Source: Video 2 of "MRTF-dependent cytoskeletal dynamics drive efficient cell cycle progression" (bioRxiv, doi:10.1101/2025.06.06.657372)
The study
The authors inactivate the SRF cofactors MRTF-A and MRTF-B in mouse fibroblasts and epithelial cells and examine proliferation, the actin cytoskeleton, adhesion and movement.

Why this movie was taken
It is one of a pair comparing wildtype and Mrtfab-/- SV40-immortalised mouse embryonic fibroblasts (MEFs). The shared caption does not label each file; from its order, Video 2 should be the Mrtfab-/- cells (Mrtfa-/-; Mrtfb fl/fl with tamoxifen-inducible Cre, treated with 4-hydroxytamoxifen to delete Mrtfb; analysed from day 12 after treatment). Cells were sparsely seeded in glass-bottom wells and imaged label-free on a Phasefocus Livecyte microscope with a 10x objective; there is no fluorescent marker, and grey level comes from the phase image. Single panel, one frame per 30 min for 96 h; the printed clock runs from 000 to 5760, which fits minutes. A scale bar is drawn but its length is not given.

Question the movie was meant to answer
What are the shape, movement and division of these cells like over four days?

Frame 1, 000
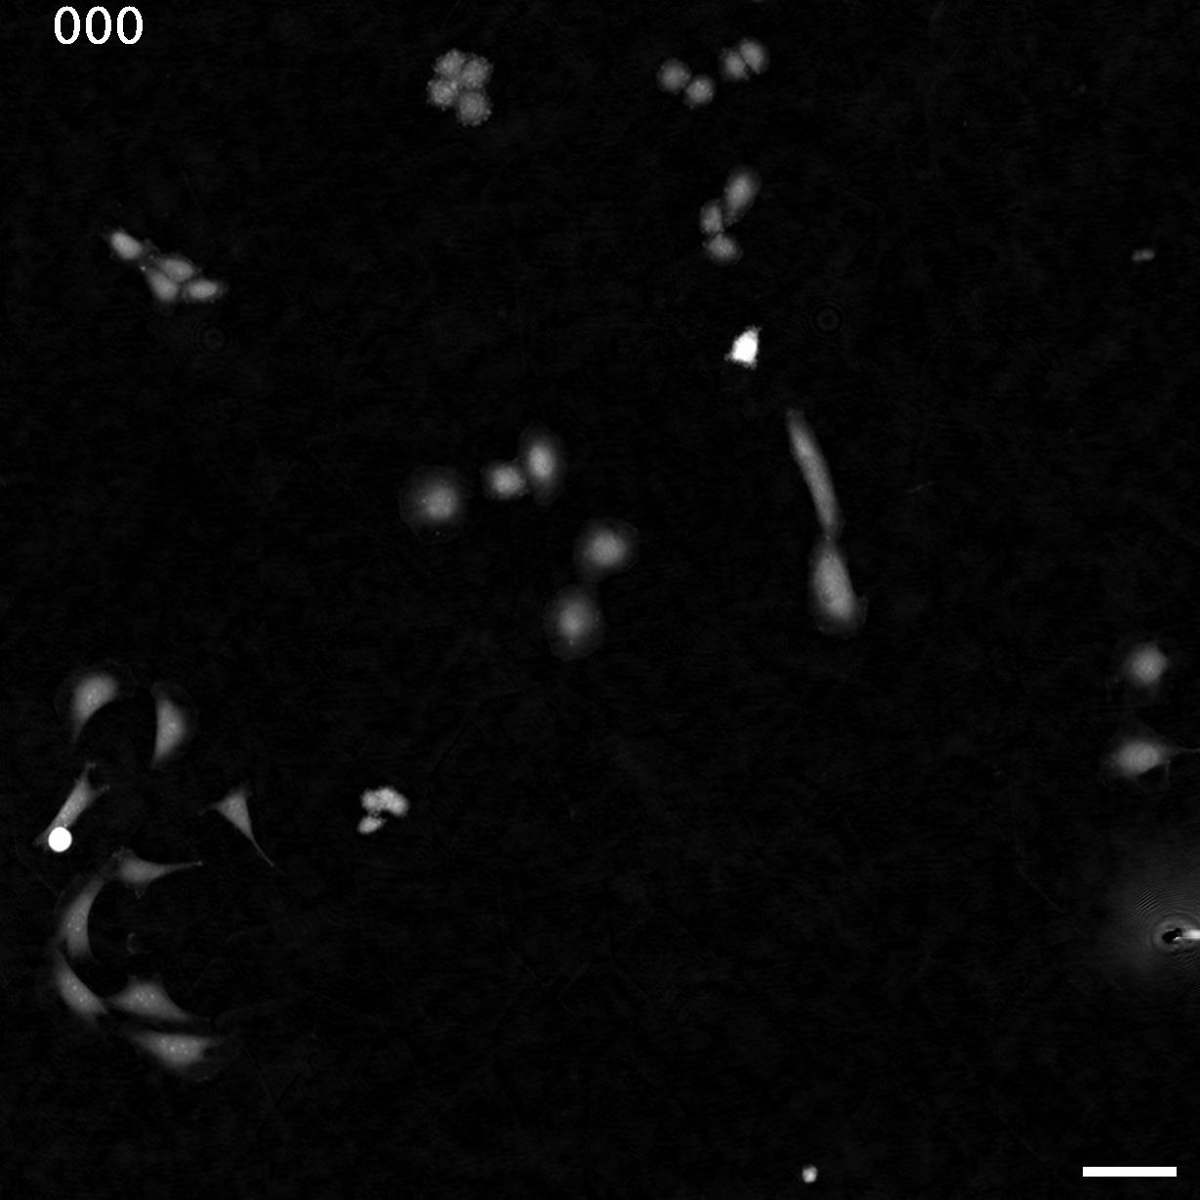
These are SV40-immortalised mouse embryonic fibroblasts, probably lacking both MRTF-A and MRTF-B, going by caption order. Fibroblasts normally crawl by pushing out actin-rich lamellae, gripping the substrate through integrin adhesions and retracting the rear with myosin. From other work, MRTFs bind G-actin; when actin polymerises they are freed to enter the nucleus and, with SRF, switch on genes for actin, its regulators and adhesion proteins, so the cytoskeleton tunes its own supply. SV40 large T antigen disables p53 and Rb, which should weaken cell-cycle arrest, so four days of filming asks whether cells without this loop can still spread, move and multiply.

At the start the population is sparse and strikingly mixed. One group of cells is well spread and polarised, with crescent or triangular bodies, drawn-out tails and faint thin lamellae. Mid-field cells are rounder, with a thick centre and a thin skirt, suggesting spreading without a clear front and rear. Others sit as small, compact cells in clumps of three to five, perhaps sister cells that have not dispersed, or cells that attached together. Phase reports optical thickness and dry mass, so the few very bright compact bodies could be rounded mitotic cells, dying cells or debris; one frame cannot decide, nor show movement.

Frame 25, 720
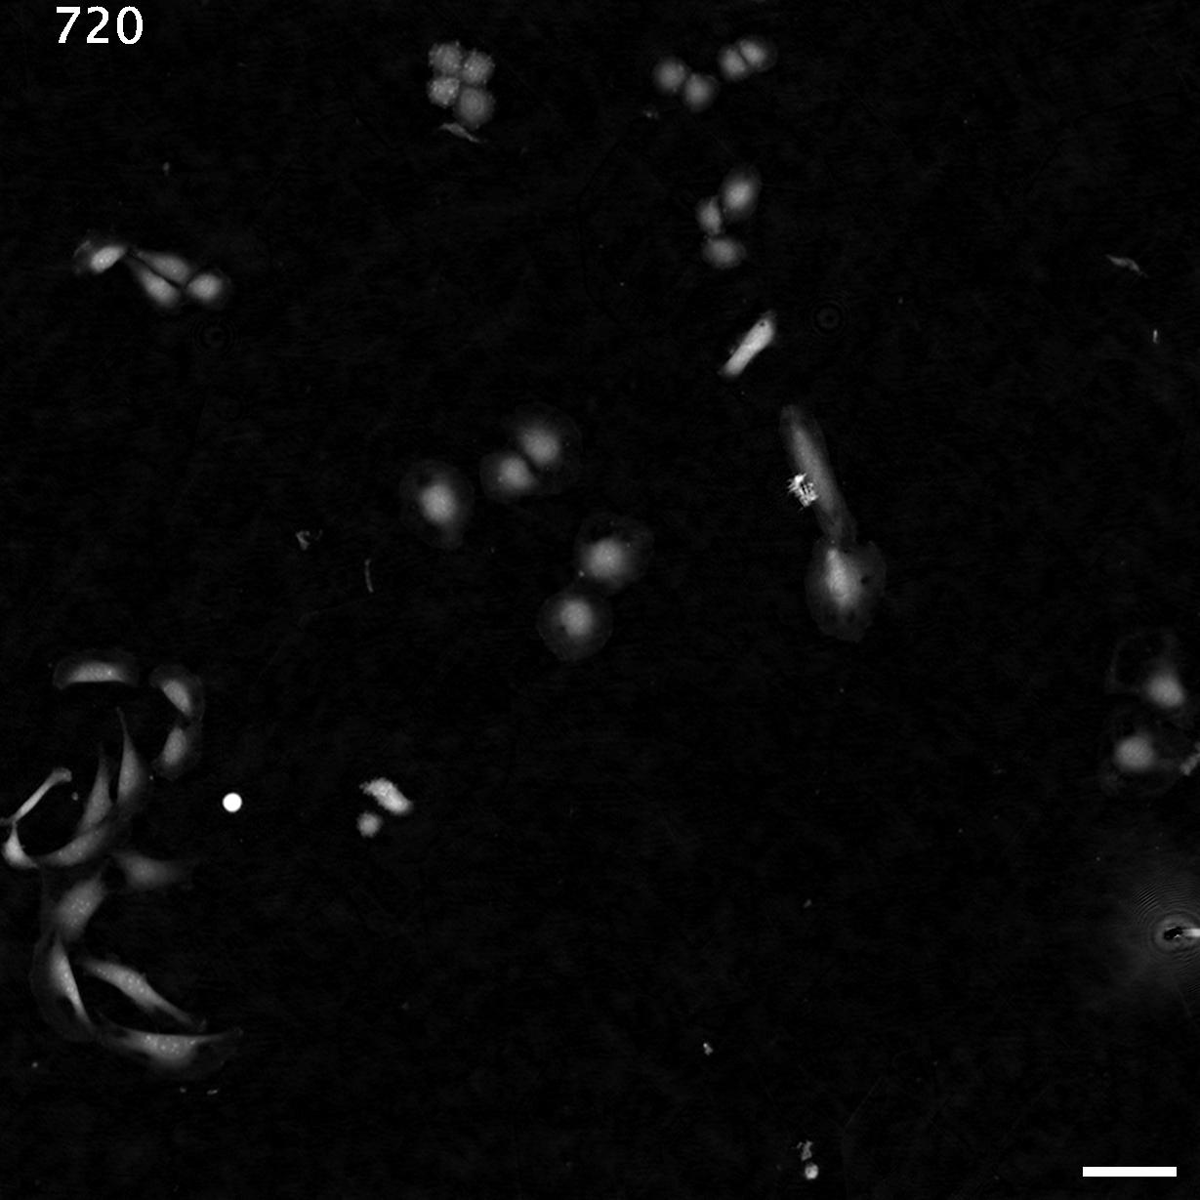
Cell-cycle activity over these 12 hours is concentrated in the polarised group. The bright sphere at the start was a mitotic cell: it had cleaved by 30, and within two hours spread cells had replaced it beside its elongated neighbour. At 360 both upper crescent cells were spheres; they cleaved together at 390, and by 480 each site held two re-spread daughters. A cell at the group's outer edge rounded near 630–660, split by 690 and is already stretching out. The triangular cell, which had stayed put, is now a sphere, probably in mitosis. Rounding requires adhesion release and a tense actomyosin cortex, so these cells can still do both and re-spread within about two hours.

The compact bright body above the long pair was a living cell: it became a smooth sphere by 330, was two-lobed at 390, then elongated, so it probably divided with its daughters staying together.

Most other cells barely travel or divide, yet the mid-field and right-edge cells widen their thin lamellae all around, so they protrude without sustained polarity. Weak traction or contractility could explain this; the dividing group might have escaped Mrtfb deletion, but nothing here tests that.

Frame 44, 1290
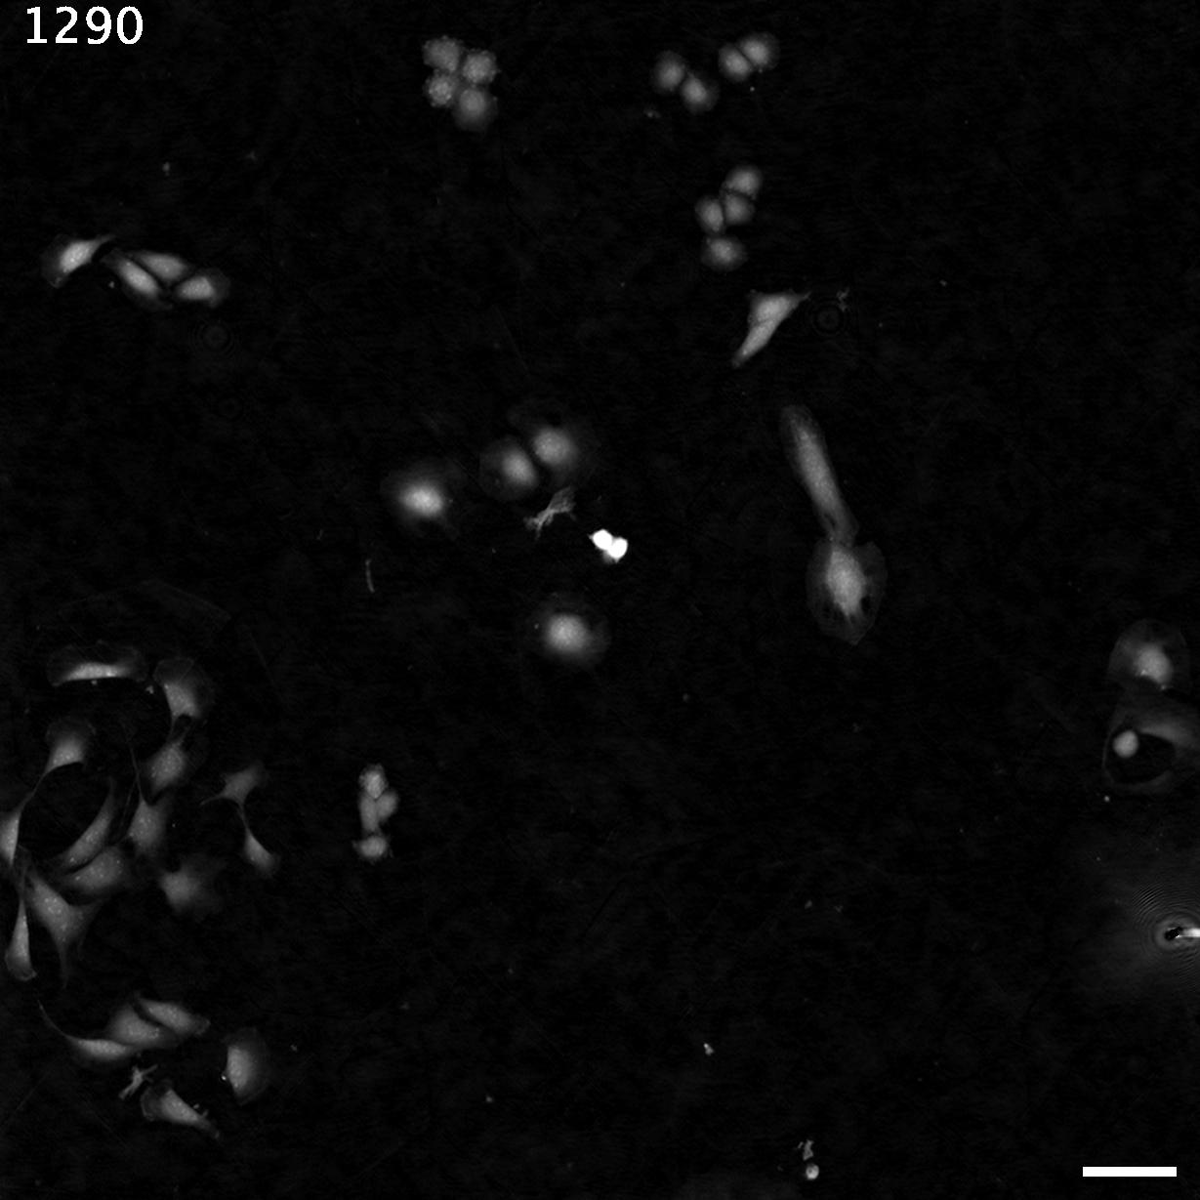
Division now clearly extends beyond the polarised group. A broad, unpolarised mid-field cell was a sphere at 1200, had cleaved by 1260, and its two small daughters are starting to flatten. In the upper three-cell clump one member became compact and bright at 900 and two small cells replaced it by 960, so four now sit together. The earlier picture of cycling as mainly a property of polarised cells was therefore too narrow.

The polarised group still divides most often. The triangular cell's mitosis is confirmed: it split by 810, and its daughters spread and moved apart, still joined by a thin strand, perhaps trailing tails or a midbody bridge. Two elongated neighbours were both two-lobed at 810 and re-spread over the next few hours; such synchrony would fit sisters, but is unproven. A further cell along the group's lower edge cleaved at 1080.

Daughters thus differ mainly in what follows division. Polarised ones extend and disperse, whereas compact ones stay clumped, probably through weak spreading and traction or persistent cell–cell contact. Rounding and cleavage evidently need less adhesive and contractile machinery than dispersal.

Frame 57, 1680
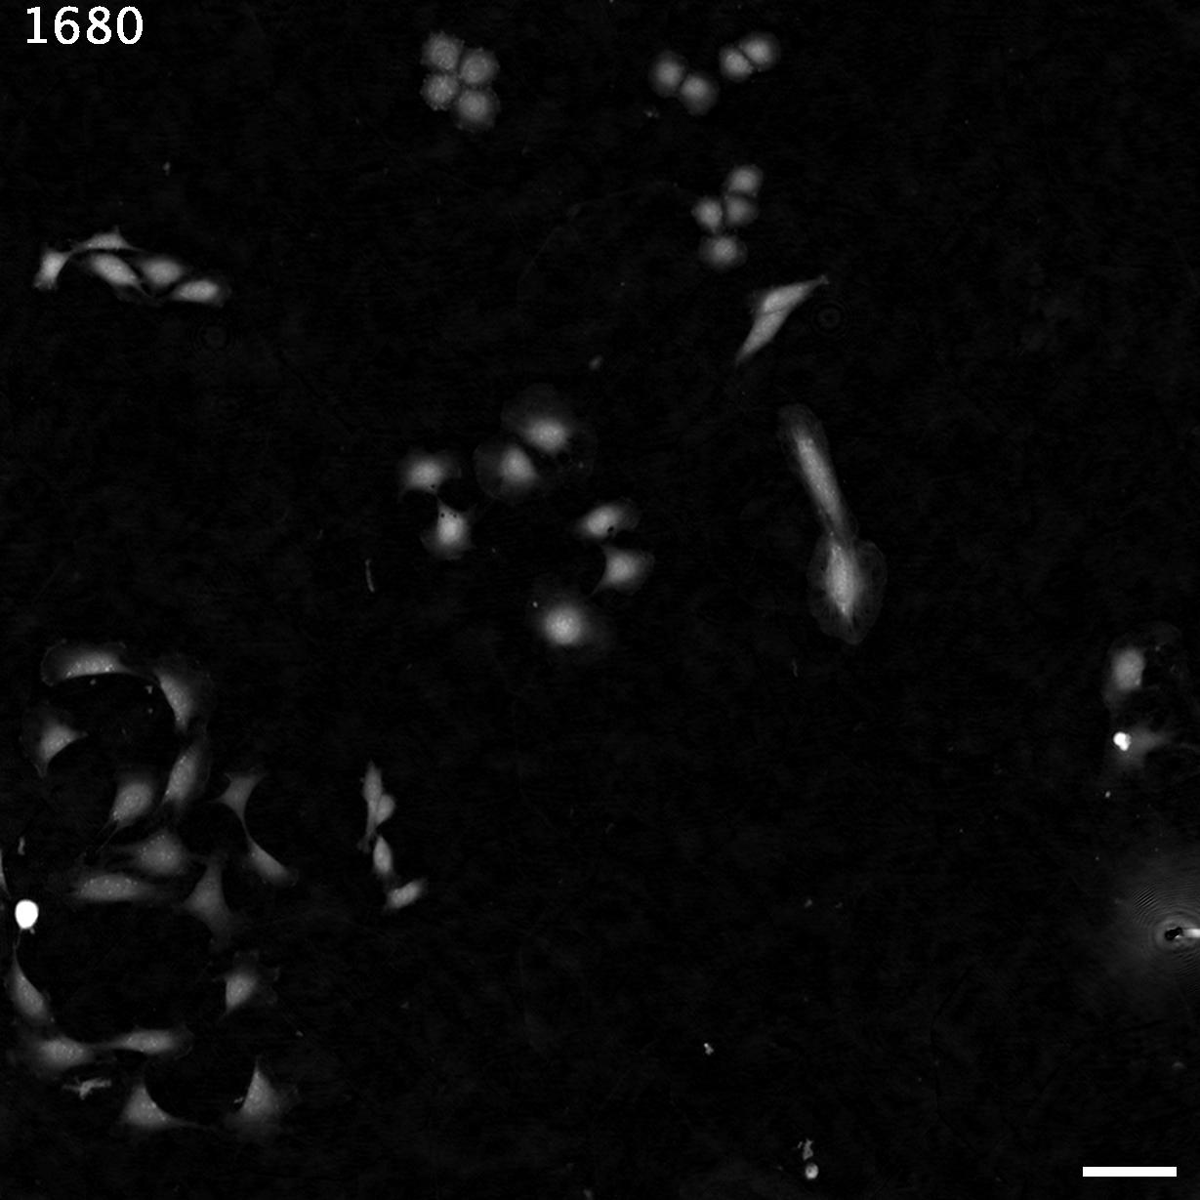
Division keeps spreading through the unpolarised cells, and it briefly gives them a front and rear. The mid-field cell that had cleaved now has two separate daughters, and its broad neighbour was a sphere at 1350, two-lobed at 1380 and re-spread as two daughters by 1500. Both pairs are angular, with lamellae facing mostly away from the sister, unlike their round mothers. Probably cleavage leaves a shared rear, and protrusion restarts at the outer poles; whether this polarity lasts is untested. The two touching cells above them, like the lowest one, have not divided. The leftmost cell of the upper-left cluster also divided around 1560, making five.

The small clump beside the polarised group is elongating and its lowest cell is pulling away, so compact cells do not always stay clumped. The topmost clumps barely change.

In the polarised group, cells rearrange and open a wide gap, and one at the edge has just rounded, probably for mitosis. At the right edge, a smooth rounded body in the ring of a spread cell abruptly condensed at 1380 and has stayed dense since without cleaving into daughters, which suits death better than mitosis.

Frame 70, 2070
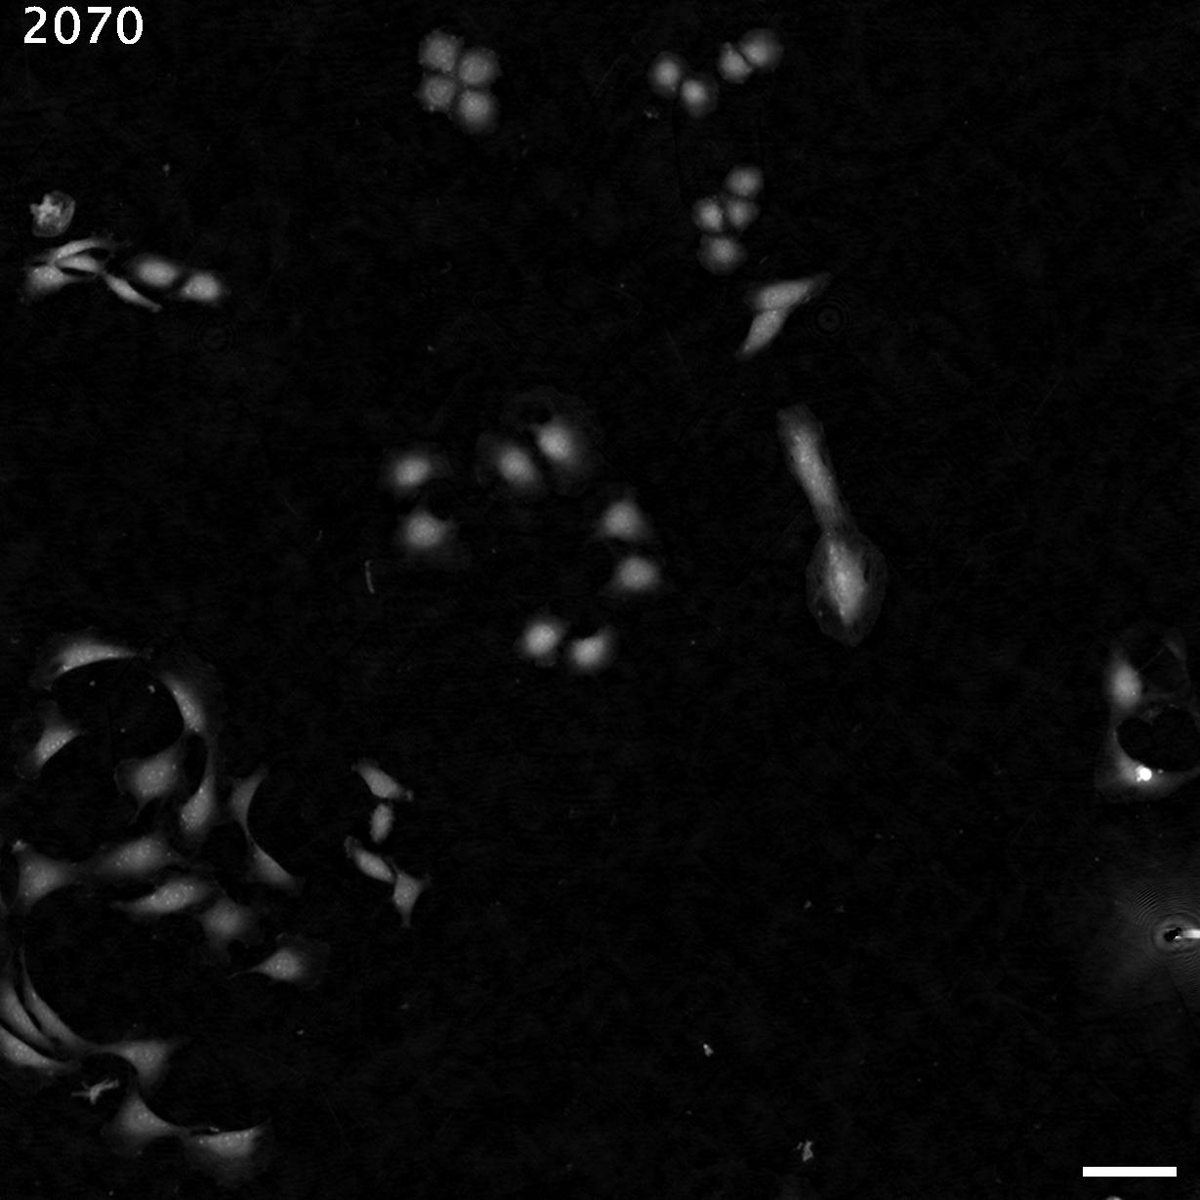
The unpolarised mid-field cells keep cycling, but the front and rear they gained at division do not last. The last undivided broad cell in the lower mid-field contracted at 1740, was a sphere at 1770, cleaved by 1800 and re-spread as two separated daughters. Meanwhile the two earlier daughter pairs have gone from angular back towards a thick centre with a thin skirt. The division geometry probably set a brief asymmetry that these cells cannot sustain, whereas polarised cells keep theirs.

In the polarised group, the rounded edge cell did divide: it was two-lobed at 1710 and spread cells replaced it by 1770, and slender, closely aligned cells now lie along that edge. The upper-left cluster also gained a member: one cell was a dense sphere at 1920 and two cells by 1980, making six; the crumpled body beside it appeared abruptly, so it probably drifted in. In the small clump beside the polarised group, the lowest cell compacted around 1830–1890 and re-spread without dividing, so brief rounding alone does not prove mitosis.

At the right edge, the dense remnant now moves with a crescent-shaped cell, perhaps stuck to it or engulfed. The topmost clumps remain static.

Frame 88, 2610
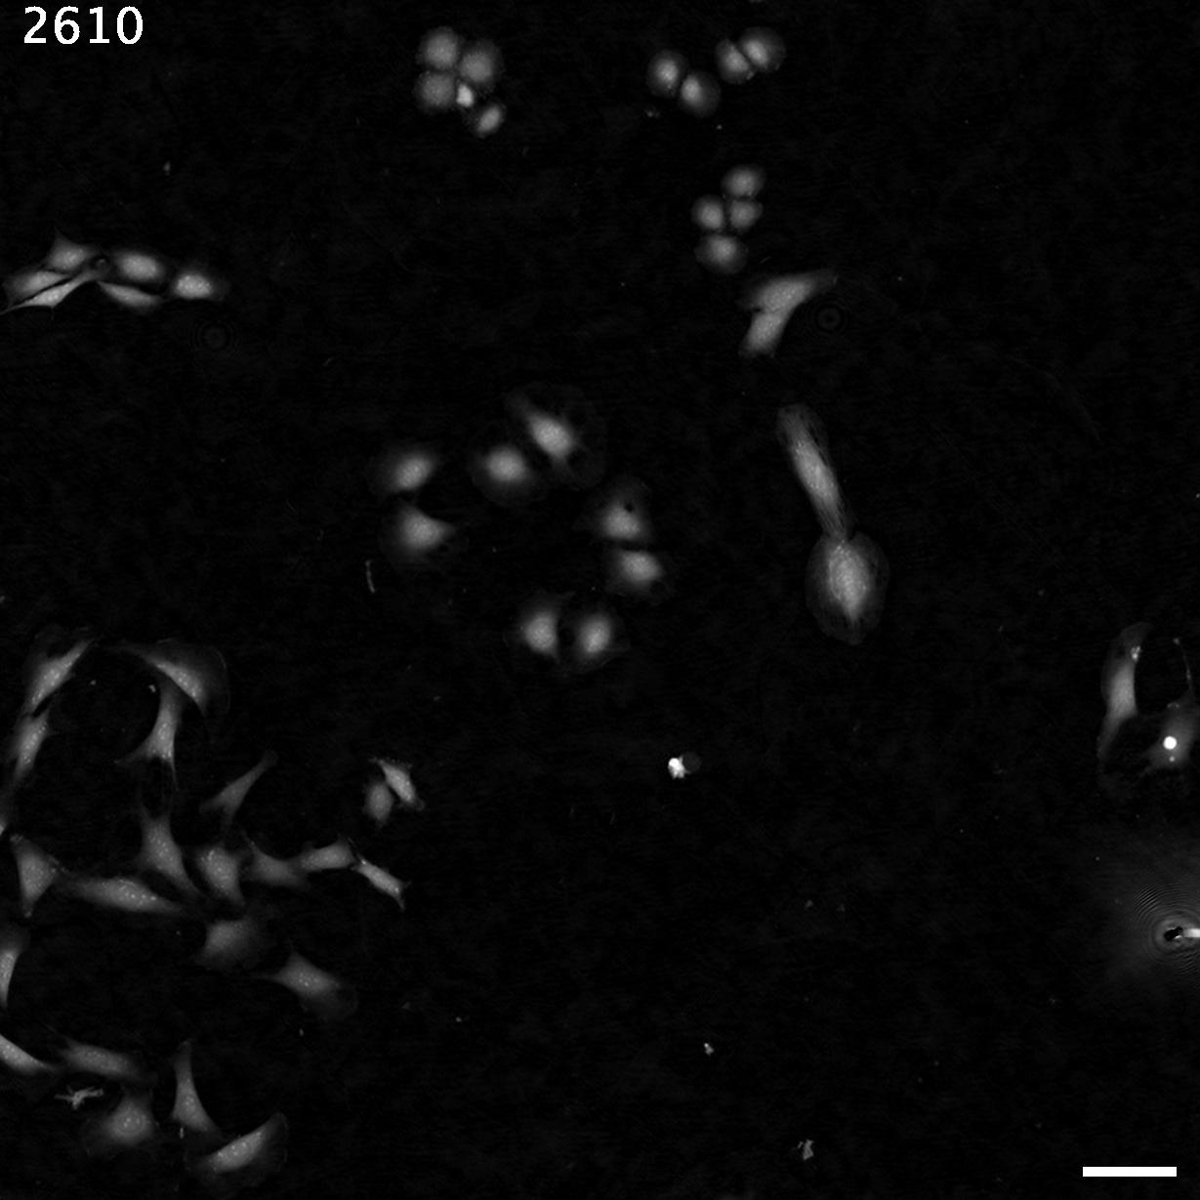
The polarised cells spend these nine hours migrating rather than multiplying. They slide past one another, lengthen and swap neighbours, but I see no new rounded cells among them and their number barely changes, so most are probably in interphase. The small clump beside them has now split. Its lower pair elongated, reached the polarised group by 2520 and made contact with it, while the upper pair stayed compact. This supports compactness being a reversible state in some cells.

The mid-field daughters are probably in interphase too. They hardly travel, yet their thin skirts widen again, as if protrusion adds spread area without the traction or front–rear bias needed for movement.

The topmost four-cell clump makes its first division of the film, after more than 40 h: one member was a sphere by 2490, cleaved by 2550, and its two small daughters are flattening against the others. These cells therefore cycle slowly rather than not at all.

At the right edge, the dense remnant still rides with a spread cell. The bright body in the open area below the mid-field cells is crossing fast in a straight path, so it is drifting.

